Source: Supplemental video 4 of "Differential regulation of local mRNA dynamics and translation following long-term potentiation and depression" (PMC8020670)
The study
The authors use molecular beacons, oligonucleotides carrying a fluorophore and a quencher that light up on binding a matching mRNA, to follow three endogenous mRNAs (Camk2a, β-actin, Psd95) in cultured neurons, at rest and after chemically induced synaptic plasticity.

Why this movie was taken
It is the control for the beacon movies. Live primary rat hippocampal neurons (about three weeks in culture) received a beacon against GFP, a non-targeting sequence, labelled with ATTO565. No stimulation is mentioned. Single panel, one fluorescence channel, apparently in inverted grey (darker = brighter fluorescence). Epifluorescence, 100× objective, 37 °C. By the methods, the full field is 133 µm × 133 µm (about 0.13 µm per pixel) and recording is 1 frame per s for up to 20 min. The file has 1201 frames but only about 401 distinct ones, so the real interval and duration are unsure. No clock or scale bar is visible.

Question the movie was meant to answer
What fluorescence, if any, does a non-targeting beacon give in the cell bodies and dendrites of live neurons, and how does it behave over time?

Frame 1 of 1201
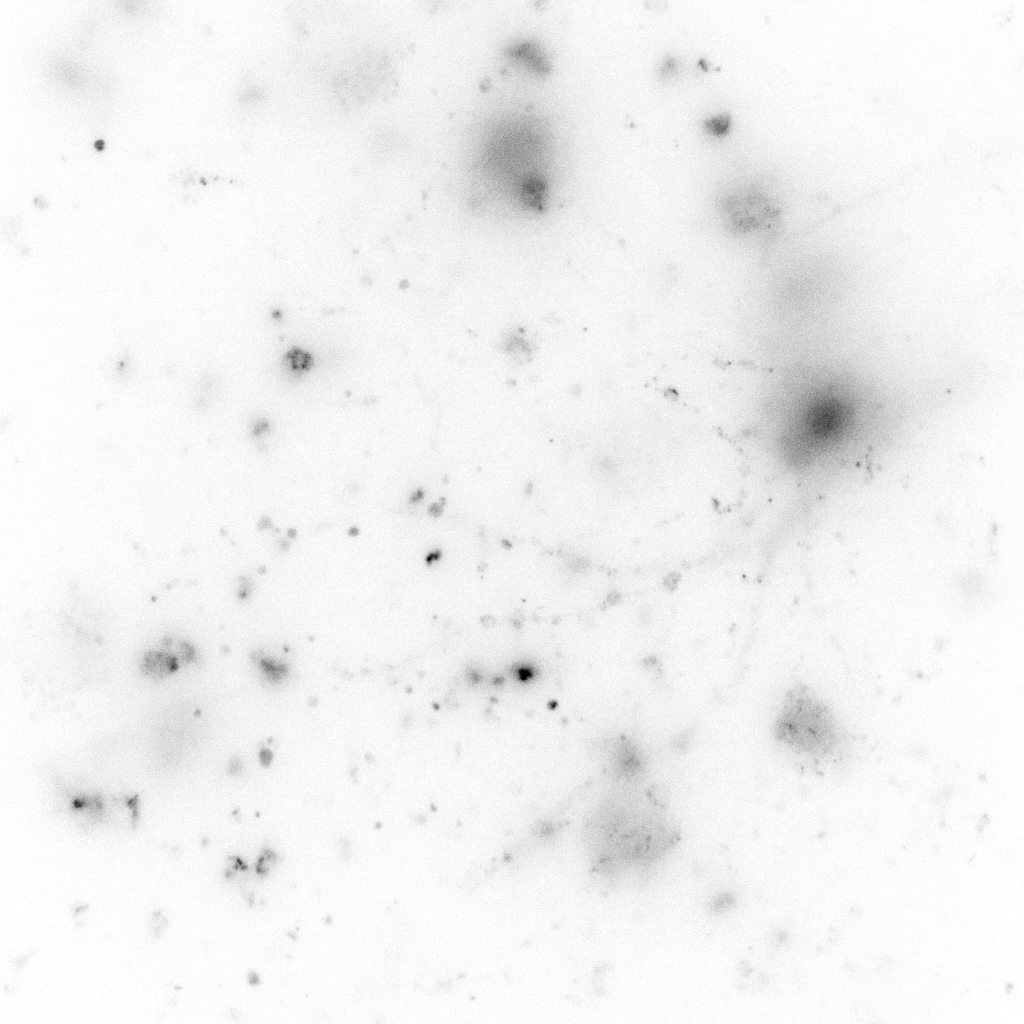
The system is a culture of mature rat hippocampal neurons, whose dendrites receive mRNAs from the cell body. In other work, these mRNAs are packaged with proteins into granules that pause, diffuse or ride motors along microtubules, so that proteins can be made near synapses. A molecular beacon reports such an mRNA when pairing opens its hairpin and separates fluorophore from quencher. This one targets GFP, which these neurons should not express, so the control asks how much light arises without a matching mRNA.

At the start, the cells are not completely dark. One neuron has a diffusely bright cell body, strongest in a core that may be its nucleus, where false-positive beacon signal is mainly found in other cells (PMC5431543), or simply its thickest part. A second, dimmer soma nearer the top of the field also glows diffusely, with a granular patch at its edge. Faint processes leave the brighter cell, and fine puncta line up along thin neurites nearby. Other bodies hold granular patches, and compact, sometimes ring-like clusters lie scattered between them.

The diffuse signal probably combines incomplete quenching, non-specific opening and autofluorescence. The clusters could be beacon trapped or degraded in endosomes and lysosomes, lipofuscin, or debris on the cells; this single channel cannot separate them. Dendritic puncta alone therefore do not prove mRNA. Whether these ones move, and how, needs later frames.

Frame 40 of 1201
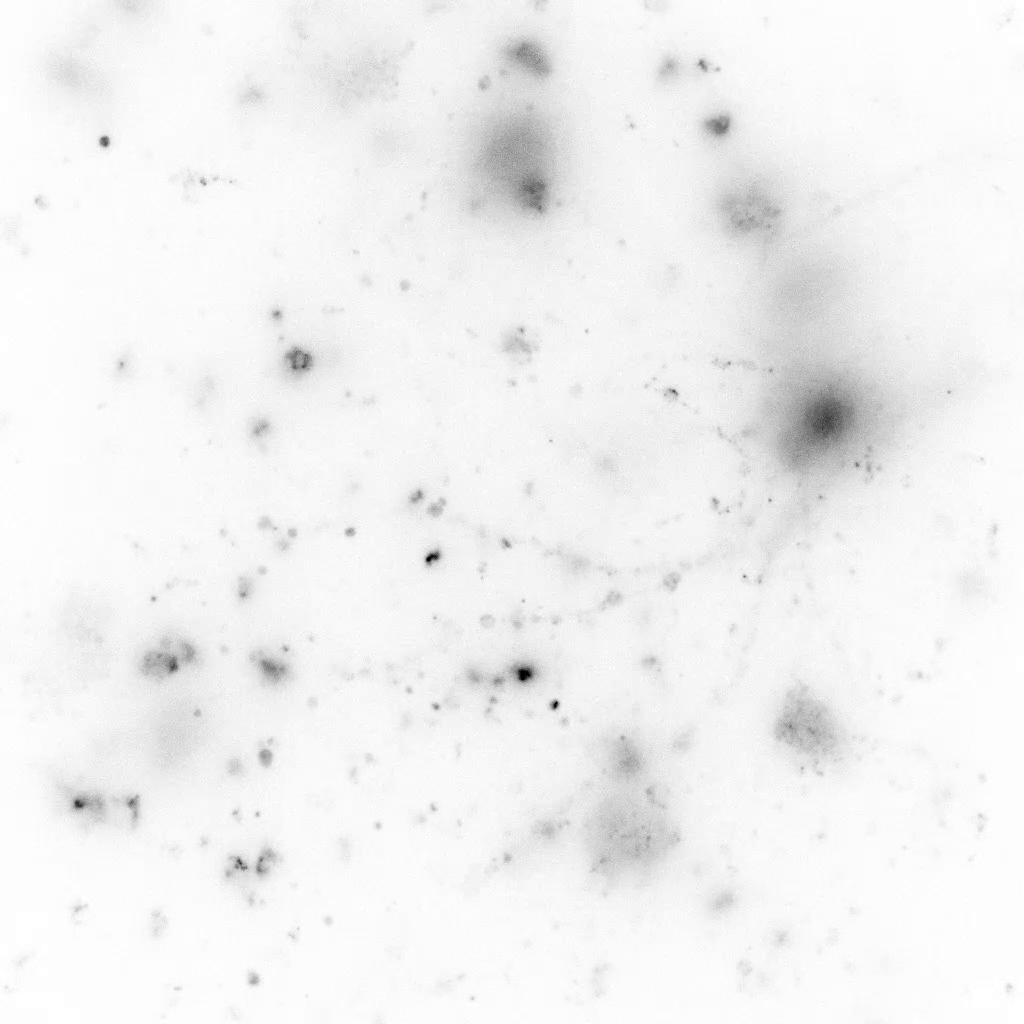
The non-targeting beacon's signal is almost static over this interval, probably some tens of seconds at most. The puncta strung along the thin neurites keep their order and spacing, and none makes a clear run along its process. The ring-like clusters hold their shape too, as expected of material held in large endosomes or lysosomes, or stuck to the cells. Stillness does not settle their identity, because genuine mRNA granules also spend long periods paused.

A few isolated compact spots do shift. One, away from the bright cell bodies, moves by somewhat less than a micrometre, and another beside a small cluster by about half that. Such short steps fit jiggling of a tethered or confined particle, perhaps a vesicle, better than sustained motor transport.

The bright cell body keeps about the same diffuse signal, with no obvious gain or loss, so beacon opening, breakdown and bleaching cause no visible net change here.

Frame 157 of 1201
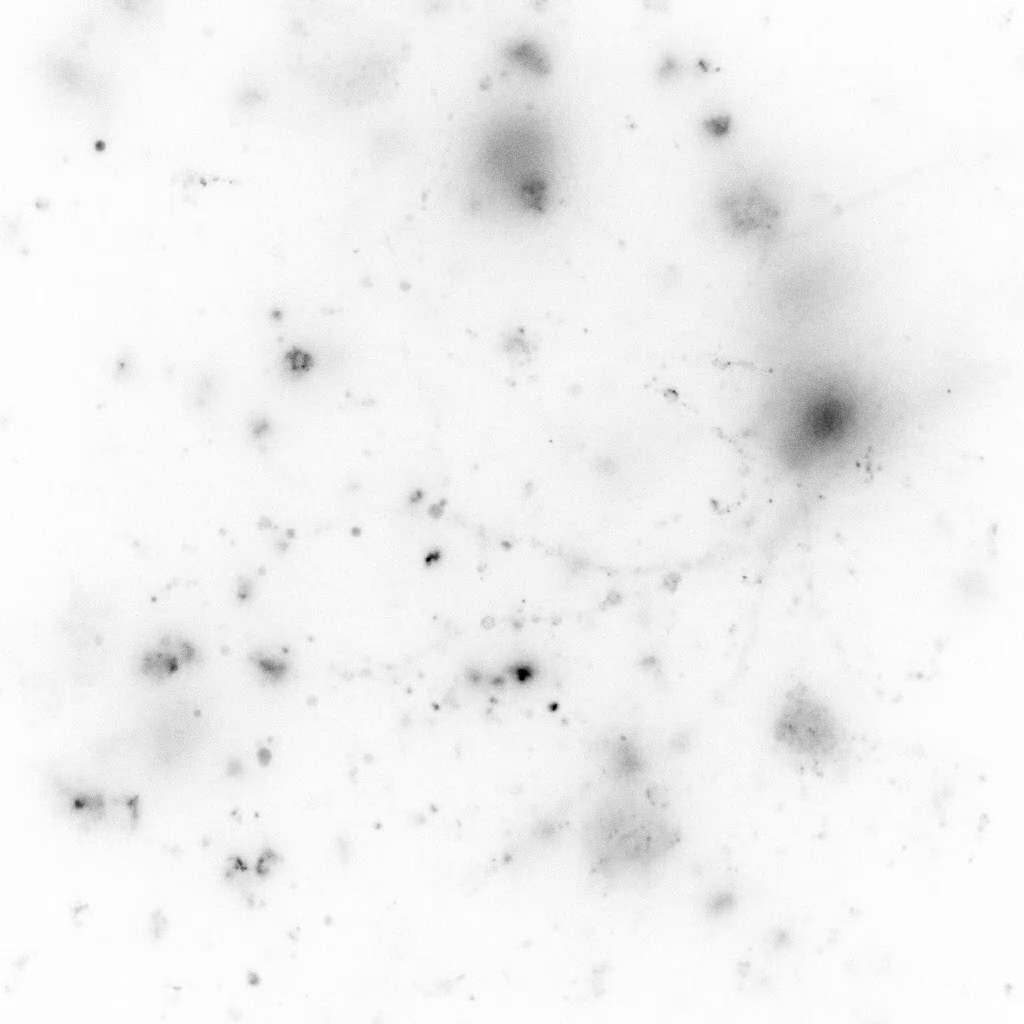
Most of the non-targeting signal stays immobile over this longer stretch, probably between 40 s and 2 min, but at least one faint particle travels. Just below the curved process, a dim spot first sits still, then hops about 1.3 µm, pauses, and hops another 1.2 µm or so toward a short column of puncta, where it pauses again. Each hop takes less than about 25 frames, so it averages at least some 0.05 to 0.3 µm/s, depending on the real frame interval. That stop-and-go pattern resembles a vesicle or endosome pulled briefly by motors or along actin, and a freed particle diffusing between sticking points is also possible. Without a target mRNA, such movement cannot be taken as proof of an mRNA granule.

The beads on the thin neurites keep their order and the large clusters stay in place. The isolated spot far from the bright soma steps back to nearly its starting position, about 0.8 µm, and another among the small clusters shifts by about 0.7 µm. Both look loosely tethered.

The bright soma keeps its glow while several weaker puncta dim, which could be bleaching, loss of material or focus. Nothing suggests that beacon is progressively opening.

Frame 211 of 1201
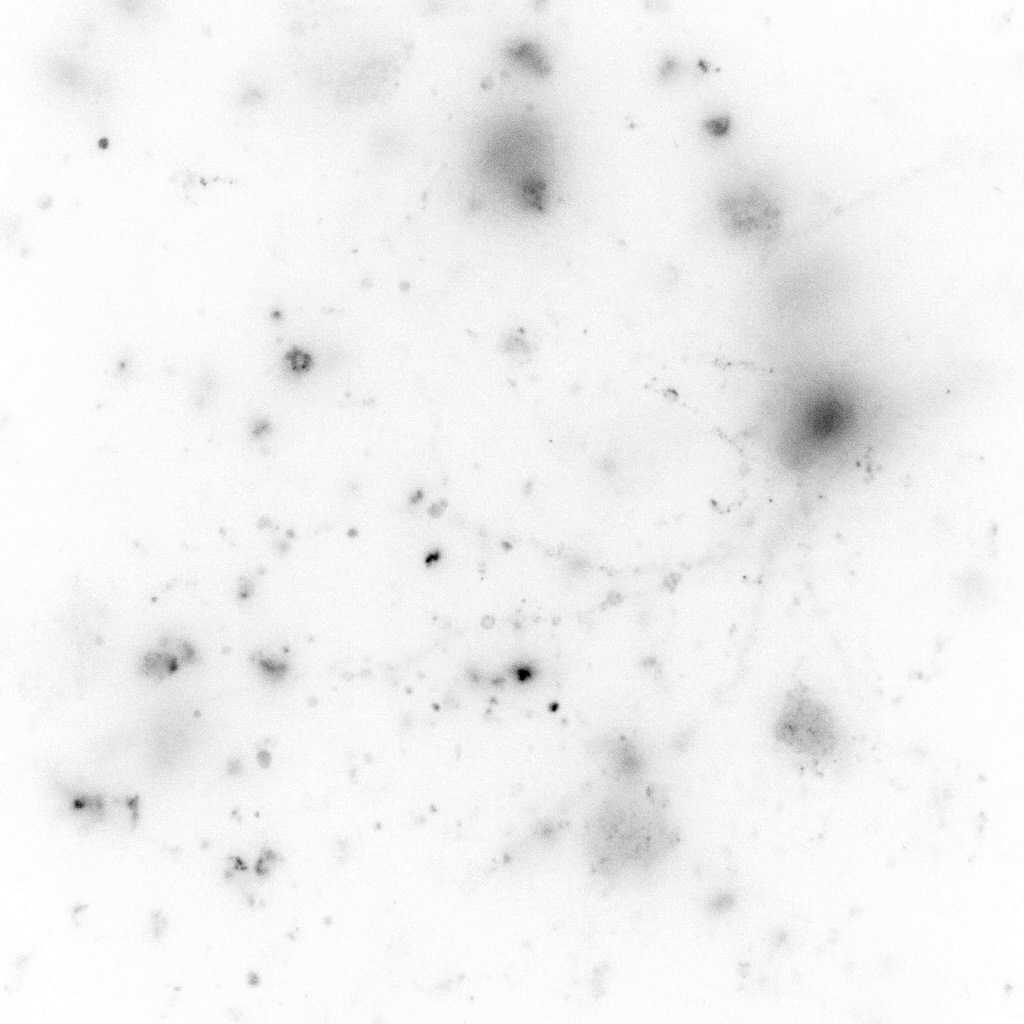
The non-targeting beacon's signal remains mostly anchored over another interval, probably 20 s to 1 min. Along the long curved process from the bright soma, and along the thin neurites nearby, the puncta keep their order without a directed run. The faint travelling particle is the exception: it makes one more hop of just under a micrometre and is lost at the top of the short column of puncta below the curved process. It may have docked or fused there, but this channel cannot tell joining from mere overlap.

The isolated spot stays near its starting place for most of the interval, then shifts by about two-thirds of a micrometre. A fainter rounded body roughly 11 µm away, about 2 µm across, changes differently: its outline stays put while the brighter part of its rim passes from one side to the other. That fits a vesicle or particle turning, or its contents rearranging, rather than both objects riding on one moving surface.

The soma glow is essentially unchanged. A few ring-like clusters also look reshaped, which could be similar internal movement. Neither suggests growing beacon opening.

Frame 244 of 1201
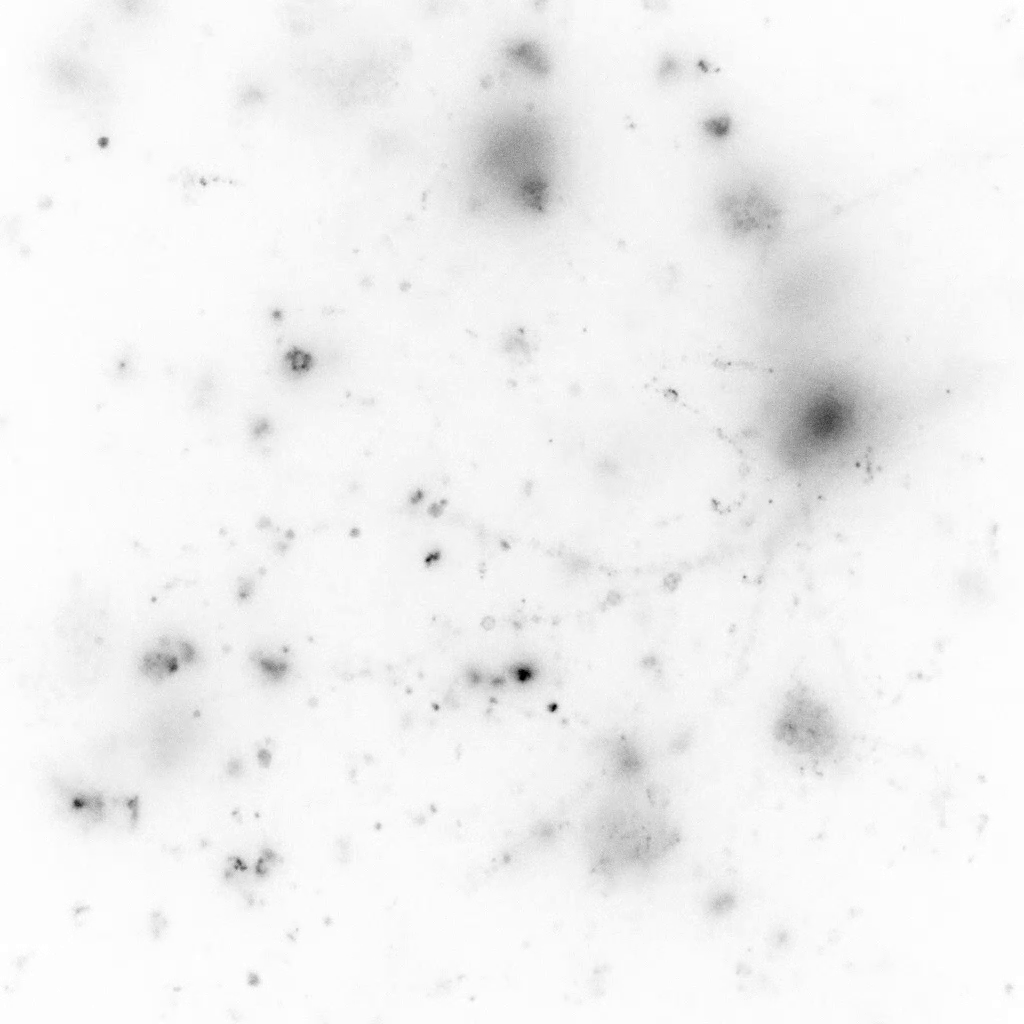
The non-targeting background stays essentially anchored over this interval, probably 10 to 30 s. Puncta along the curved process and the thin neurites keep their order and none makes a run. The paired clusters near the far end of that process stay in place, though one looks slightly rearranged inside, and a compact spot nearby shifts by only about a quarter of a micrometre. These changes are small enough to be confined jiggling or a slight focus change.

The persistent rings lying among the neurites, roughly 1.5 µm across, are much larger than typical mRNA granules known from other work. Their hollow look better fits beacon or autofluorescent material at the rim of a swollen endosome or lysosome, or on a cell fragment.

The soma's glow is also steady, but that does not mean its molecules are still: freely diffusing oligonucleotides would blur into a constant haze at this frame rate. A steady total simply gives no sign of further beacon opening.

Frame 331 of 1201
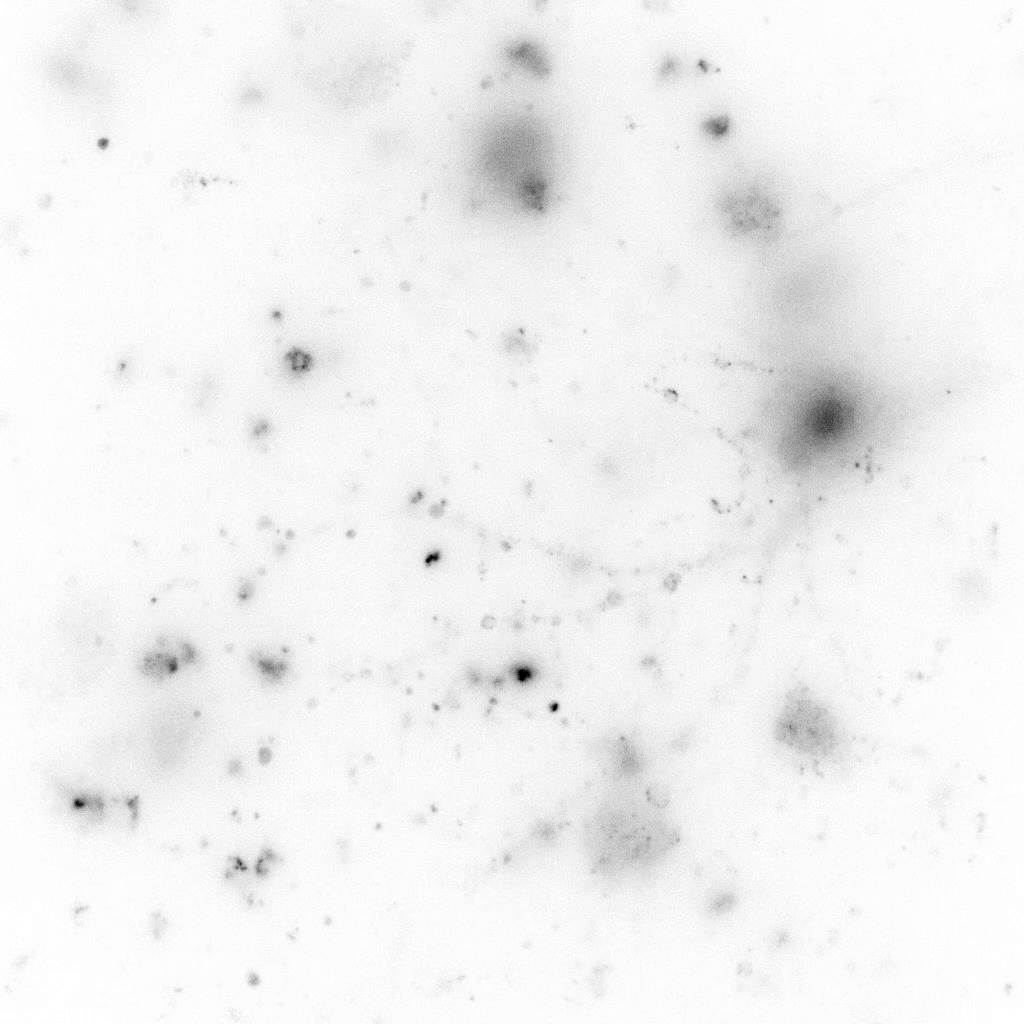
The non-targeting beacon's signal stays anchored over this interval, probably 30 to 90 s. Puncta along the curved process and nearby thin neurites keep their order, again without a directed run. An isolated compact spot among the small clusters shifts by about half a micrometre, consistent with its earlier confined movement.

The partial ring at the granular cell body below the neurites, about 3 µm across, changes along its rim. Its brightest bead stays anchored while a second bead becomes distinct beside it on the same arc. Beads shifting along one rim fit contents rearranging on the membrane of a large endosome or lysosome, or at the edge of a cell fragment, although a slight tilt of the structure could look similar.

The two diffusely glowing somata are level or a few per cent brighter, while several weaker puncta and granular bodies hold or dim slightly. The rise is too small to separate from focus or display scaling, so it is not evidence that beacon is opening. The faint process below the bright soma gains little if any contrast, with no front moving along it.

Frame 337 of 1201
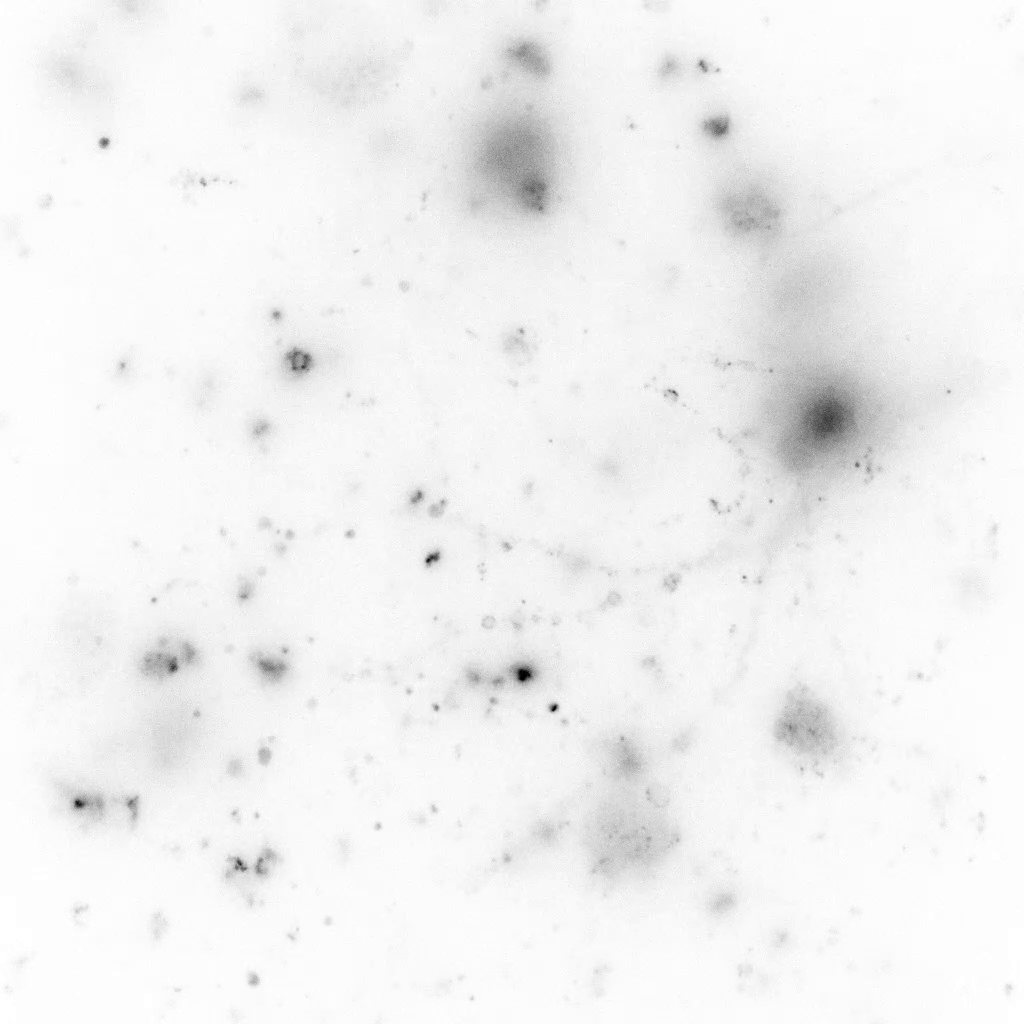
The non-targeting beacon's signal does not redistribute over this short interval, probably only 2 to 6 s. The puncta along the curved process and thin neurites keep their order, and the bright soma keeps its glow. A motor-driven granule at about 1 µm/s, the usual dendritic run speed of β-actin mRNA in other work (PMC9804286), could have moved several micrometres even in this time, so the stillness argues against fast transport of the visible puncta, though not against slow or paused cargo.

The faint process descending from the bright soma and the partial ring by the granular cell body also look the same once neighbouring frames are averaged. The small differences in graininess between single frames come from video compression and carry no biology. Beads on the ring's rim stay where they were, so whatever rearranged them works over tens of seconds rather than a few seconds.

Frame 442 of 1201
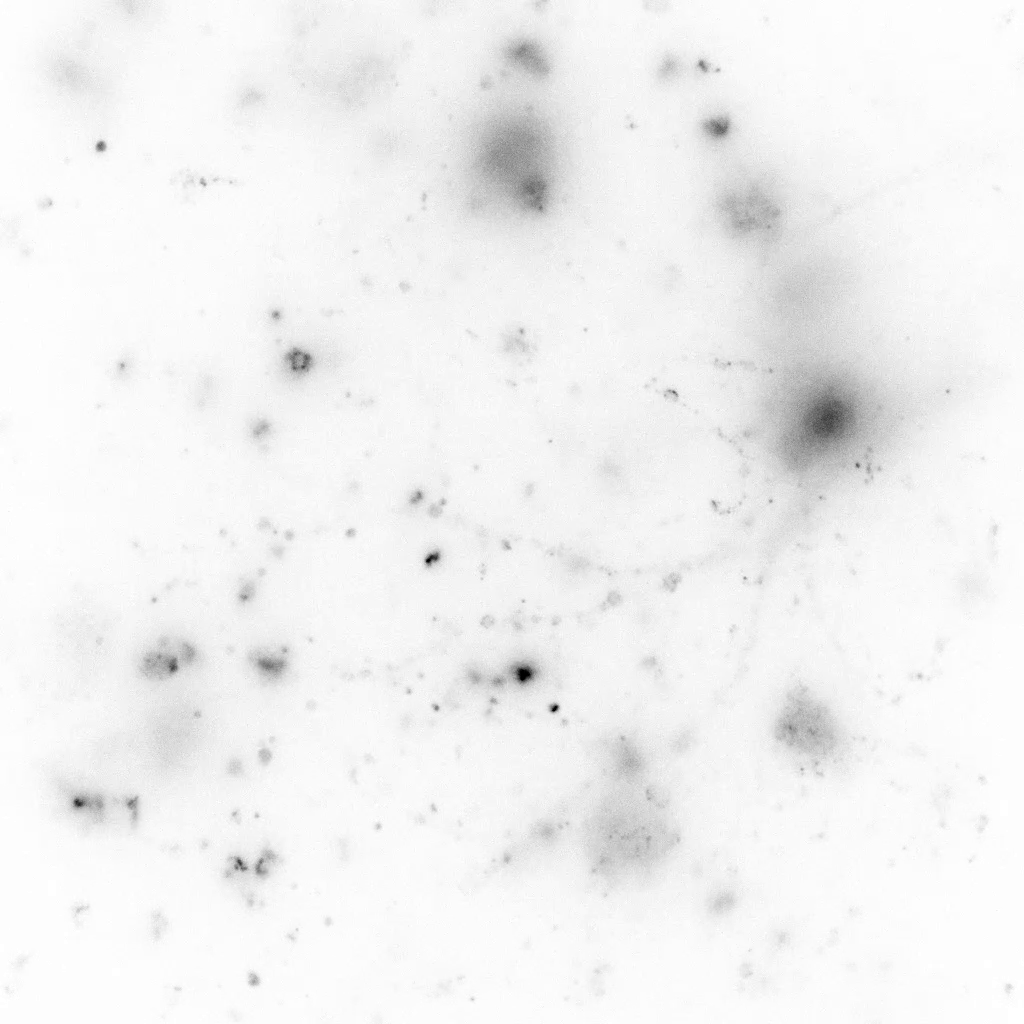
The non-targeting beacon's signal remains mostly held in place over this interval, probably 35 to 105 s. The puncta along the curved process and the thin neurites keep their order. Away from these beads, a faint spot comes into view in the area above the curved process and shifts by about 1 µm before dimming again. It may be a small vesicle or particle moving in and out of focus, and it is too dim here for its route to be clear.

The partial ring beside the granular cell body keeps its open, C-shaped outline, with two beads still side by side on its rim, so it shows no growth, collapse or fusion.

The isolated spot far from the bright soma shifts by about two-thirds of a micrometre back toward its starting place, reversing its last displacement. Reversal within the same small area fits a tethered vesicle or particle, not drift or sustained motor transport.

Several weaker clusters continue to dim while the bright soma stays level. The differing pools could bleach or lose material at different rates. There is still no sign of accumulating open beacon.

